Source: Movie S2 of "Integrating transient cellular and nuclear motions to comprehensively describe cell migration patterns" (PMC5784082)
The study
The authors film single cultured cells together with their nuclei and measure, minute by minute, how far the centroid of the cell and the centroid of the nucleus move, in order to describe how different cell types migrate.

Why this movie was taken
It is one of five example movies (S1-S5), each chosen to show one typical migratory activity of NIH 3T3 mouse fibroblasts. A single cell is shown, with no drug or knockdown mentioned. The cell is labelled with red fluorescent protein (RFP) and the nucleus with Hoechst 33342; the file overlays the two simultaneous recordings in one panel. The cell body appears magenta and the nucleus whitish to green, display colours the paper does not explain. Cells were grown on fibronectin-coated glass-bottom dishes and filmed with a 20x objective, one image per minute over 20 min. The file has more frames than this implies, so neighbouring frames may be repeated or blended. No clock or scale bar is visible in the frames seen.

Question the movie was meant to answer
How do the cell outline and the nucleus move relative to each other during this activity, and where does the cell's shape change?

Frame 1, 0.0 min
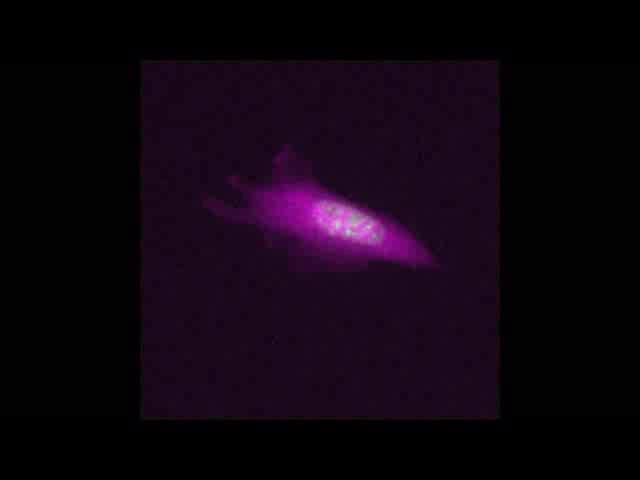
This NIH 3T3 fibroblast is already polarised on its fibronectin: one end tapers to a point, while the opposite end broadens and splits into two slender processes, with a thin, pointed extension nearby on one flank and a faint, flat margin along the other. The RFP apparently fills the cytoplasm, so its brightness should roughly track cell thickness; the faint outer parts are probably thin, spread lamella. Hoechst marks an elongated nucleus aligned with the cell's long axis and lying nearer the tapered end. Its bright puncta are probably chromocentres, the clustered AT-rich heterochromatin typical of mouse nuclei, and the intact oval outline indicates interphase.

In migrating fibroblasts generally, actin polymerisation pushes the margin outward, integrins anchor it to fibronectin, and myosin II contraction pulls in the rear as adhesions release. Actin cables, microtubule motors and intermediate filaments couple to the nucleus through LINC complexes, so the nucleus can follow the cell body, lag behind it or move separately. Comparing the two centroids tests that coupling.

The layout suggests a front at the branched end and a tail at the tapered end, but one frame cannot show direction: the slender processes could be new protrusions or retraction remnants still held by adhesions.

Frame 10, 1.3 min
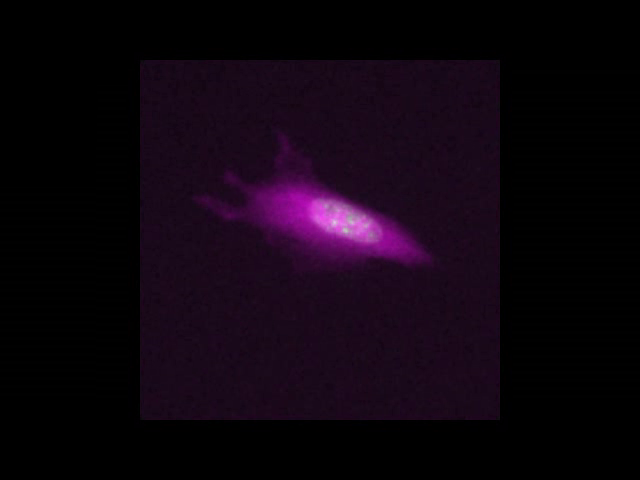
The fibroblast is beginning to shift toward its branched end, which supports the front-tail layout suggested earlier. Both slender processes reach slightly farther out, and the flank extension lengthens most, drawing out to a thin tip. They are therefore more likely growing protrusions than retraction remnants, probably pushed by actin polymerisation, although coarse compression in the first frame may exaggerate their growth. The tapered end draws in slightly over the same interval, as expected if myosin II contraction pulls the tail while its adhesions slide or release. These frames cannot show whether front or rear moved first.

The nucleus moves the same way, but by less than the tips, a small fraction of its own length. Its oval shape, orientation and chromocentre pattern are kept, so it is mostly translating rather than rotating or deforming. So far the cell changes shape mainly at its edges, with the nucleus following modestly, probably through its cytoskeletal links.

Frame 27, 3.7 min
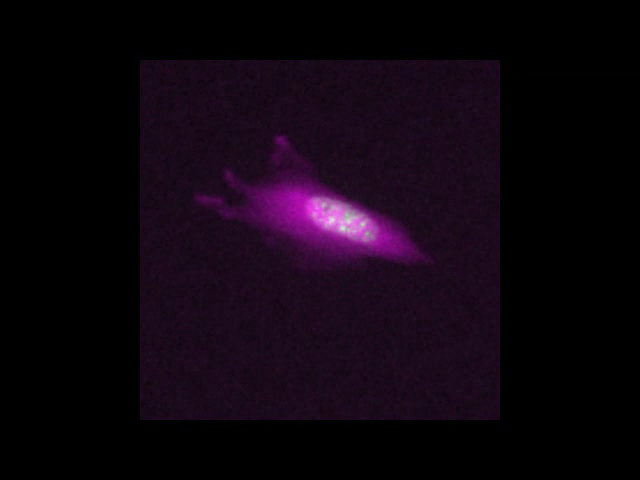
The fibroblast's nucleus and surrounding cytoplasm keep moving toward the branched end while the cell's outermost tips largely stall. The nucleus advances gradually by roughly a twentieth of its length, with its oval shape and chromocentre pattern kept, so it is being carried along rather than squeezed. It also turns by about two degrees, its frontward end swinging toward the flank protrusion, while the cell's long axis changes much less; uneven pull from cytoskeletal links on its two sides could produce this. The tail tip slips in a little until about 2.4 min and then holds, but the cytoplasm just ahead of it narrows, leaving a thin, faint point. Probably adhesions still hold the tip while actomyosin contraction draws the contents forward.

At the front, the two slender processes bend and change outline with no clear net gain. The flank extension becomes a broader-based triangle, and its tip draws back slightly into a brighter, thicker knob, perhaps a ruffle or folded membrane. This weakens my earlier view of steady outgrowth: these protrusions look more like fluctuating, partly anchored extensions. Nuclear movement is therefore not simply tracking tip extension minute by minute.

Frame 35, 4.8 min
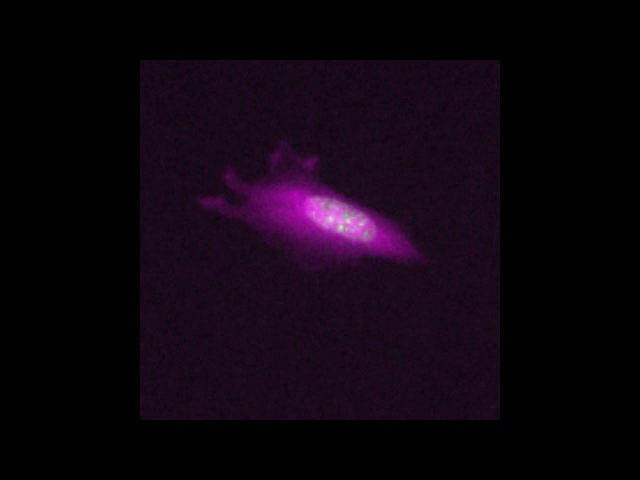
The fibroblast is reorganising its flank protrusion while its tail gives way. A second short lobe grows from the tailward edge of the flank triangle and ends in a bright knob, while the original tip fades and draws back slightly, leaving a forked margin. Actin assembly has probably shifted to a new site along this edge as the old tip thins or folds back. The lobe seems to emerge gradually, but possible frame blending prevents reading its true speed.

The tail tip, nearly fixed before, now draws in by roughly a tenth of a nuclear length, suggesting that its adhesions are slipping or releasing under contraction. The longer front process also shortens slightly and thickens, so the cell is contracting a little along its axis rather than advancing at both ends. The nucleus creeps forward by only a few hundredths of its length, with shape and chromocentre pattern unchanged. Shape change is therefore concentrated at the flank and tail, with little matching nuclear displacement.

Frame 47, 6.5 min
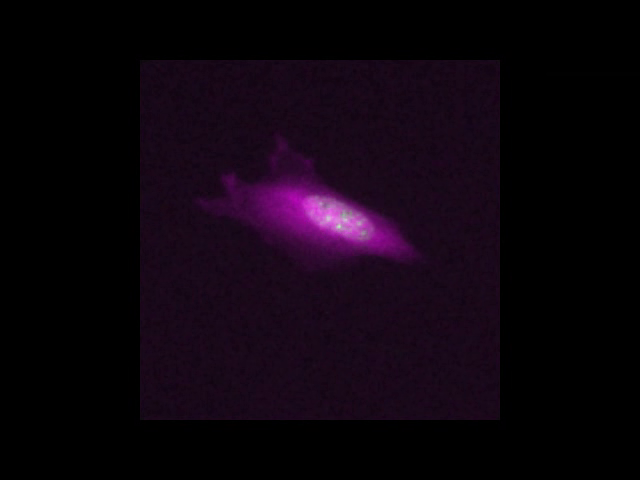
The fibroblast is now spreading thin lamella between its protrusions, turning separate processes into a more continuous front. Faint cytoplasm fills most of the notch between the two front processes, probably a lamellipodial sheet built by branched actin and using the processes as anchored edges. The shorter process first swells into a bright knob, peaking near 5.9 min, then dims and flattens; this is probably a ruffle or fold forming and subsiding, though vertical movement cannot be excluded.

On the flank, the tailward knob fades as the fork fills into a faint sheet, and the original tip then lengthens again, most clearly near the end. My suggestion that actin assembly had shifted away from that tip was therefore too strong: growth there paused and resumed.

The tail tip draws in slightly, and the nucleus advances by about three hundredths of its length without obvious deformation. It turns by almost another degree in the same sense as before, so by now it has rotated about four degrees while the long axis of the cell body has hardly changed. Nuclear transport thus stays slow and steady, with a slight turn, while the margin remodels faster.

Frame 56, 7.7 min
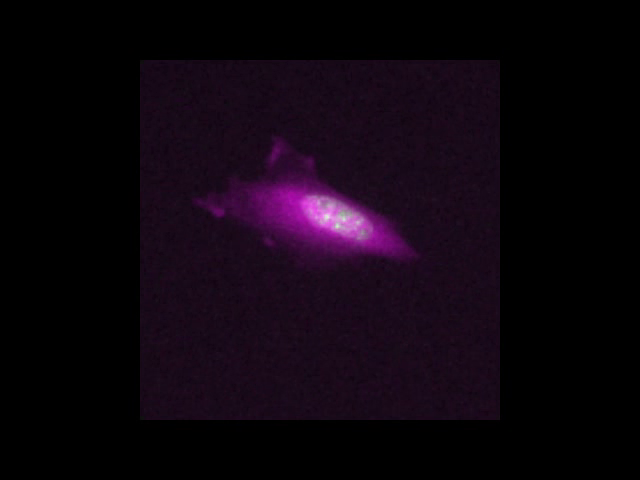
The fibroblast is redistributing its edge activity, with small thickenings building at several margins while the front gains almost no ground. The short front process loses its knob and nearly flattens into the faint sheet, while a bright swelling builds along the edge of the longer process. Another small patch appears on the opposite, previously quiet flank. RFP probably brightens there because the edge is folding or ruffling upward where actin assembles without firm adhesion; small blebs could look similar. These patches brighten in place, but frame blending may create that gradual rise.

The flank protrusion's renewed lengthening does not last: its tip draws back slightly and thickens into a streak along its frontward edge, while its tailward corner sharpens into a knob. The faint sheet between them persists.

The tail tip retracts a little, and the nucleus creeps frontward by about two to three hundredths of its length, its shape and chromocentre pattern kept. This suggests slow pulling of the cell body continues largely independently of local edge cycles.

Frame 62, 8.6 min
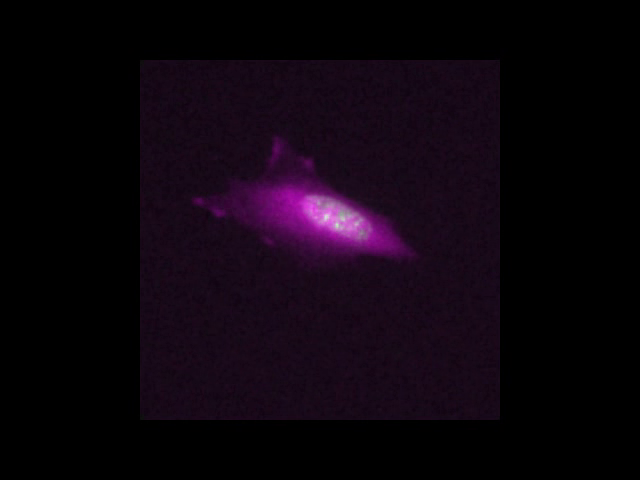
The fibroblast enters a quieter stretch in which its margin thickens locally but the cell body hardly travels. At the front, the long process gains a compact bright knob at its very tip, mostly late in the interval, with almost no outward extension, while the swelling behind it persists. Cytoplasm is probably collecting in a small ruffle or folded tip rather than driving a new advance.

The flank protrusion's tailward corner draws in slightly and rounds into a clearer knob, while the streak below its main tip dims and the tip itself holds its place. This fits a weakly attached corner folding back beside a better anchored tip, though adhesions are not labelled. The patch on the opposite flank also fades, so that edge activity was transient.

The tail tip slips in only slightly, and the nucleus shifts by about a hundredth of its length, close to the detection limit, without turning. Forward transport has therefore slowed nearly to a pause, so my earlier "slow and steady" description no longer holds.

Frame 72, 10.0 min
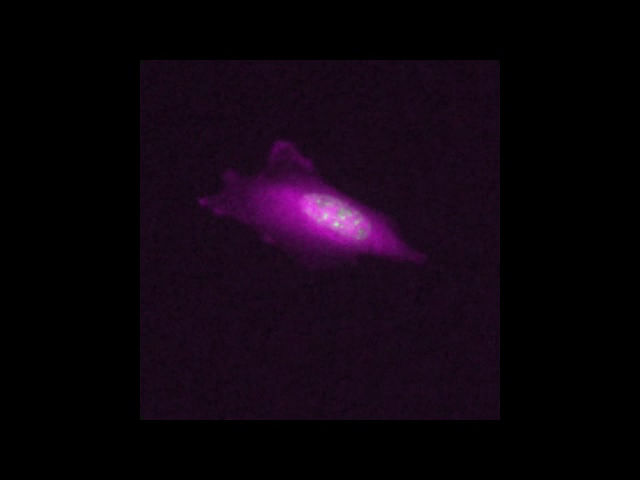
The fibroblast partly reverses its axial movement: its tail lengthens while its leading process shortens. The tail tip had been slipping in, but now extends as a narrow, faint process by about a tenth of a nuclear length, mostly midway through the interval. Actin-driven protrusion is one explanation; cytoplasm refilling a thin retraction remnant is another. Either way, my front-tail reading should not imply that the rear only retracts.

The long front process draws in by slightly less and its knobs dim, probably as weakly held membrane is pulled back. Between it and the flank protrusion, a short lobe re-emerges, mostly late, within about a tenth of a nuclear length of where the second front process peaked as a knob near 5.9 min before flattening. The same stretch of margin is therefore protruding again, perhaps because actin regulators or adhesions persist there. The flank protrusion's pointed tip broadens and blunts, and a continuous rim links it to the tailward corner, perhaps a folded or ruffling lamellipodial edge.

The nucleus shifts only one to two hundredths of its length toward the front and turns by at most half a degree. The edges thus remodel at both ends, with almost no matching nuclear displacement.

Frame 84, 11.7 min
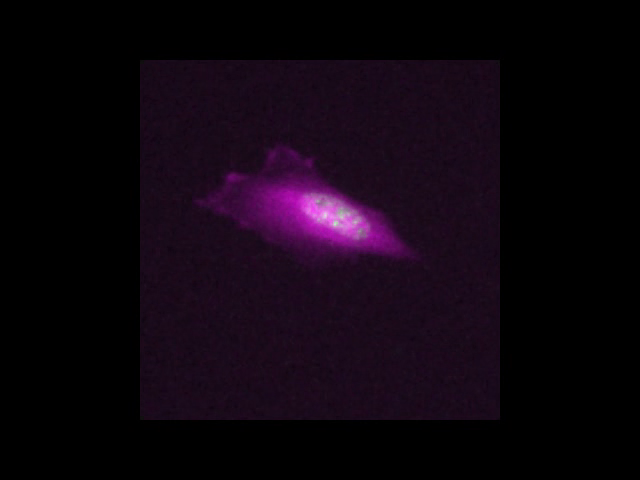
The fibroblast resumes its front-tail pattern: the tail draws in again while the front spreads as a thin sheet. The tail tip loses nearly a tenth of a nuclear length, cancelling most of its recent extension, so that lengthening was not a lasting reversal of polarity. The thin tail process probably lacked firm adhesions and yielded to contraction.

At the front, the long process's bright tip dims early, then reaches slightly farther out as a faint point, consistent with a fold flattening into lamella. The new lobe beside it swells into a knob, peaks about midway, then flattens into a streak along the margin, repeating the rise and fall of earlier probable ruffles. The flank protrusion draws back slightly and broadens, and its tailward corner sharpens into a small knob late.

The nucleus shows no clear displacement or rotation, so tail retraction and front spreading reshape the cell around a nearly stationary nucleus.

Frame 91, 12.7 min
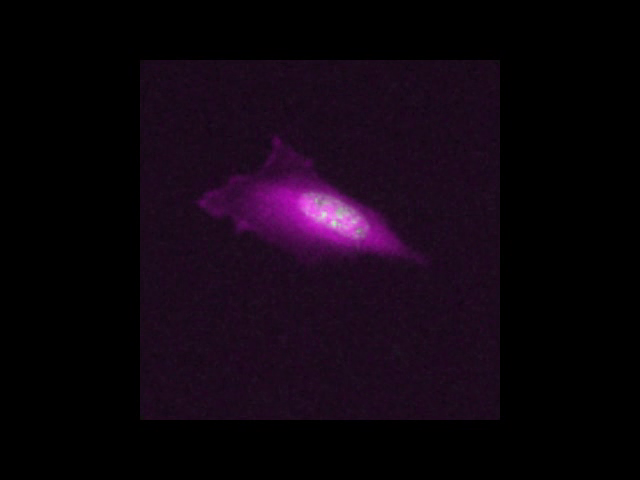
The fibroblast lengthens at its tail and flank together while its leading process thickens, so the return to a front-tail pattern I described last time was only brief. The tail tip again extends as a thin, faint process by about a tenth of a nuclear length. This second lengthening makes the rear look like a site of repeated extension and withdrawal, through either weak actin-driven protrusion or cytoplasm refilling a narrow strand.

The flank protrusion changes from blunt to sharply pointed, gaining a similar distance before a small knob forms at its tip, while its tailward corner dims. Actin assembly has probably refocused at that tip. The leading process's faint point draws back slightly and rounds into a brighter end, the neighbouring streak subsides, and a small knob builds on the opposite flank, as expected if local ruffles or folds are turning over.

The nucleus creeps only one to two hundredths of its length toward the front, unrotated, so these opposed edge movements produce little nuclear transport.

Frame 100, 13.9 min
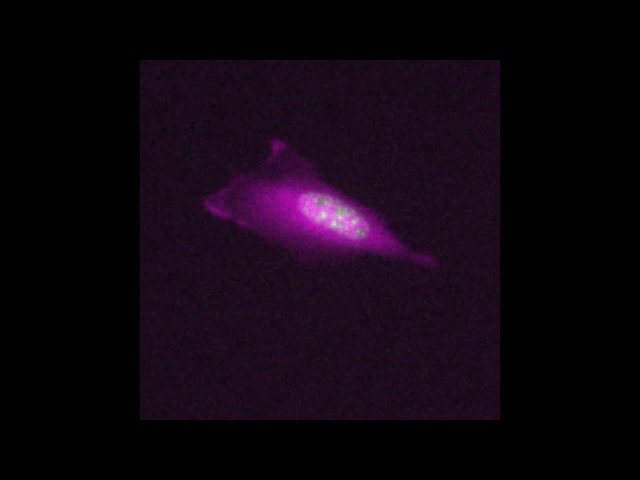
The fibroblast extends its tail further while its front draws in and smooths, so rearward extension now outweighs any forward spreading. The tail tip gains a little over a tenth of a nuclear length, fairly steadily, and builds on the previous lengthening instead of cancelling it. The process also brightens and ends bluntly, so more cytoplasm has entered it. This could be active actin-driven protrusion or cytoplasm pushed into the strand; without an actin label, the two cannot be separated.

The leading tip retracts by roughly half that distance. The notch beside it fills, the opposite-flank knob flattens, and a bright streak forms along this straightened edge, probably membrane folding back as the margin comes under tension. The flank tip barely moves, but its knob thickens and broadens while the tailward corner fades into the sheet, as if extension there has stalled into a ruffle.

The nucleus shows no clear shift or rotation, so its slight forward creep has stopped while both ends of the cell move tailward.

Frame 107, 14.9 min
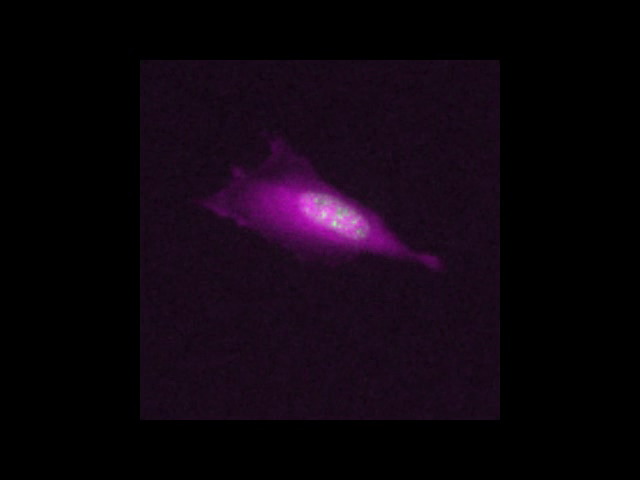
The fibroblast now extends at both ends and along its flank, so the tailward shift I described last time gives way to a general lengthening. The tail tip gains a little under a tenth of a nuclear length, its third lengthening in a row, and swells into a bulb beyond a narrower neck. A spreading, actin-driven tip could produce this, as could cytoplasm collecting at the end of a strand; the persistence slightly favours active protrusion.

At the front, the bright streak fades and a faint point reaches out, mostly late, as if folded membrane were flattening into thin lamella. A small lobe emerges early between the leading tip and the flank protrusion and forms a compact knob, near where an earlier lobe rose and subsided, so this margin may repeatedly start protrusions. The flank knob dims as a very faint extension appears beyond it.

The nucleus shows no clear shift or rotation, as expected if opposing edge extensions exert little net pull on it.

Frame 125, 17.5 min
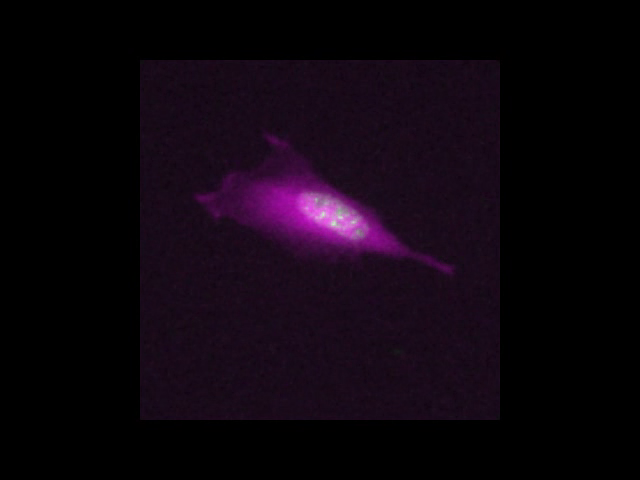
The fibroblast keeps stretching its tail while its front remodels around nearly fixed tips, so the cell grows longer without travelling as a whole. The tail tip gains about 0.15 of a nuclear length, its fourth lengthening in a row. Its bulb persists at first, then thins into an even, slender strand, as if collected cytoplasm were being spread along an advancing process. This strengthens the case for active protrusion, probably supported by actin or microtubules, though neither is labelled.

On the flank, the faint extension fills and sharpens as the knob behind it flattens, then gains no more ground. The neighbouring lobe's knob fades, a brighter one rises slightly frontward, peaks near 16.8 min and subsides into a broader sheet, another probable ruffle cycle. The leading tip holds its reach and brightens late while the margin beside it draws in, suggesting an anchored tip between retracting edges.

The nucleus shifts at most a hundredth of its length frontward, so sustained tail growth does not drag it rearward. It does turn by about one degree, in the same sense as early in the movie, so it can still rotate slightly while its transport is nearly stopped.

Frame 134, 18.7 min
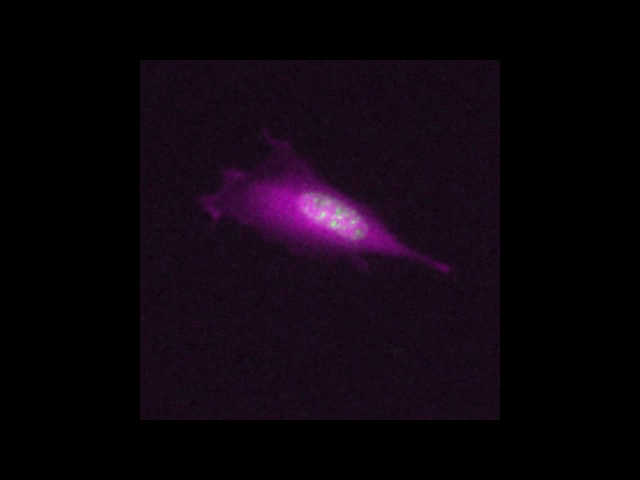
The fibroblast stops lengthening and draws in slightly at both ends, while new protrusive activity appears on its sides. The tail tip retracts by about 0.05 of a nuclear length, its strand thins and its end narrows, breaking the run of four extensions. The tail may have reached a point where contraction matches its adhesions and growth. The leading tip withdraws by a similar distance and dims, while the corner beside it thickens into a knob. My suggestion that this tip was anchored therefore held only briefly.

On the flank, the protrusion's tip thins to a faint point, with at most slight extension, and the neighbouring sheet sharpens into a corner with a bright edge, probably folded or ruffling membrane. A small spur also emerges, mostly late, from the opposite flank beside the nucleus's tailward end, perhaps a new actin-driven protrusion from the faint lamella there.

The nucleus shows no clear shift or rotation, as expected if the inward pulls from both ends roughly balance.

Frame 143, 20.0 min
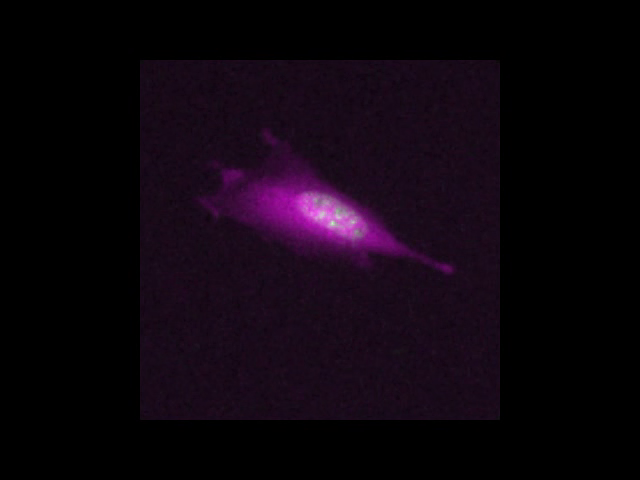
The fibroblast ends the movie still remodelling its edges around a nearly fixed nucleus. The tail regains about 0.05 of a nuclear length and its tip swells into a small bulb, cancelling the recent retraction, so the balance between contraction and growth I suggested there was at best momentary.

At the front, the corner beside the flank protrusion fills into a bright triangle and sends a faint, thin extension beyond it, probably new actin-driven outgrowth from a ruffling or thickened edge. The leading tip holds its reach while its neighbouring knob flattens. On the flank, the tip brightens as the shoulder behind it fades, as if cytoplasm were entering the thin extension. The opposite-flank spur persists and broadens, supporting a real protrusion.

The nucleus shifts by about a hundredth of its length and turns by half a degree. Across the movie it moved frontward by nearly a quarter of its length, about 70% of it before 8 min, crept more slowly until about 12.7 min and then almost stopped. It also turned by about seven degrees, mostly in the first ten minutes, with its frontward end swinging toward the flank protrusion. Front, flanks and tail kept changing throughout. Edge activity and nuclear transport are therefore only loosely coupled on this timescale, probably because scattered, opposing edge forces produce little net pull.

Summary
This fibroblast couples a fast-remodelling margin to a slower cell body. In fibroblasts generally, actin assembly, integrin adhesion and myosin II contraction reshape the edge, while LINC-linked cytoskeleton positions the nucleus. None of these is labelled here. From 0 to about 8 min, the tail drew in by roughly a third of a nuclear length and the nucleus crept toward the branched end, turning slightly, while the leading tip gained little. Thin lamella filled the front notch by 6.5 min, and knobs rose and subsided, probably as ruffles or folds. The nucleus then slowed, and almost stopped after 12.7 min. The tail lengthened briefly near 10 min, retracted by 11.7 min, then grew by about half a nuclear length up to 17.5 min into a slender, bulb-tipped strand that persisted to 20 min, past its starting reach. Front and flank kept remodelling. The cell therefore changed from mild frontward transport to stretching around a nearly fixed nucleus, without sustained migration. The authors call this activity "protrusion"; the tail strand is its largest lasting extension.

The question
The movie answers this largely. Individual edges and the nucleus are loosely coupled, but the two centroids are not far apart: up to 12.7 min the nucleus and the thresholded cell outline both moved frontward by roughly a quarter of a nuclear length. Then the outline's centroid slipped back by a few hundredths as the tail grew, while the nucleus held its place. The nucleus's total of 0.24 of its length compares with about one nuclear length in the authors' "detachment" example. It also turned about seven degrees, its frontward end swinging toward the flank protrusion, while the cell body's axis turned by only about two degrees. Comparing 0.0 with 6.5 min shows nuclear advance with tail retraction; 12.7, 14.9 and 20.0 min show large edge changes around an almost stationary nucleus. Shape changed most at the tail, the flank protrusion and the front margin, with smaller changes on the opposite flank. Thin, dim margins make the cell centroid depend on the threshold: its frontward travel by 12.7 min ranges from 0.21 to 0.33 of a nuclear length.

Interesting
First, the tail switched from retraction to growth after nuclear transport slowed. Polarity may be weakening, or a second protrusive end forming. Fibroblasts are known for transient front protrusions and abrupt, irregular tail retraction, and in NIH 3T3 cells Cdc42 is active in front protrusions and absent from retracting tails (PMC10881163), so Cdc42 activity at the growing tail would be a telling test. The switch is clear; its cause and link to the nucleus are uncertain. Imaging F-actin, microtubules and paxillin, then locally activating or inhibiting Rac or RhoA at the tail, would help.

Second, lobes repeatedly rose on one stretch of margin between the leading tip and flank protrusion, with peaks near 5.9, 11.0 and 16.8 min, a smaller knob near 14.8 min and another brightening at 20.0 min. The first was the original second front process. All lay within about a fifth of a nuclear length of one another, so I am fairly sure of both the recurrence and the site. This may be an excitable actin site or repeated failed adhesion. Faster TIRF imaging of actin and adhesions, with Arp2/3 inhibition, could separate these.

Third, the faint margin on the opposite flank drew in gradually, by about a quarter of a nuclear length beside the cell's middle, while a spur appeared there near 18 min and persisted. Lamella may be withdrawing as the tail lengthens, but thinning below detection is possible. My confidence is moderate; a membrane marker and interference reflection microscopy would help.

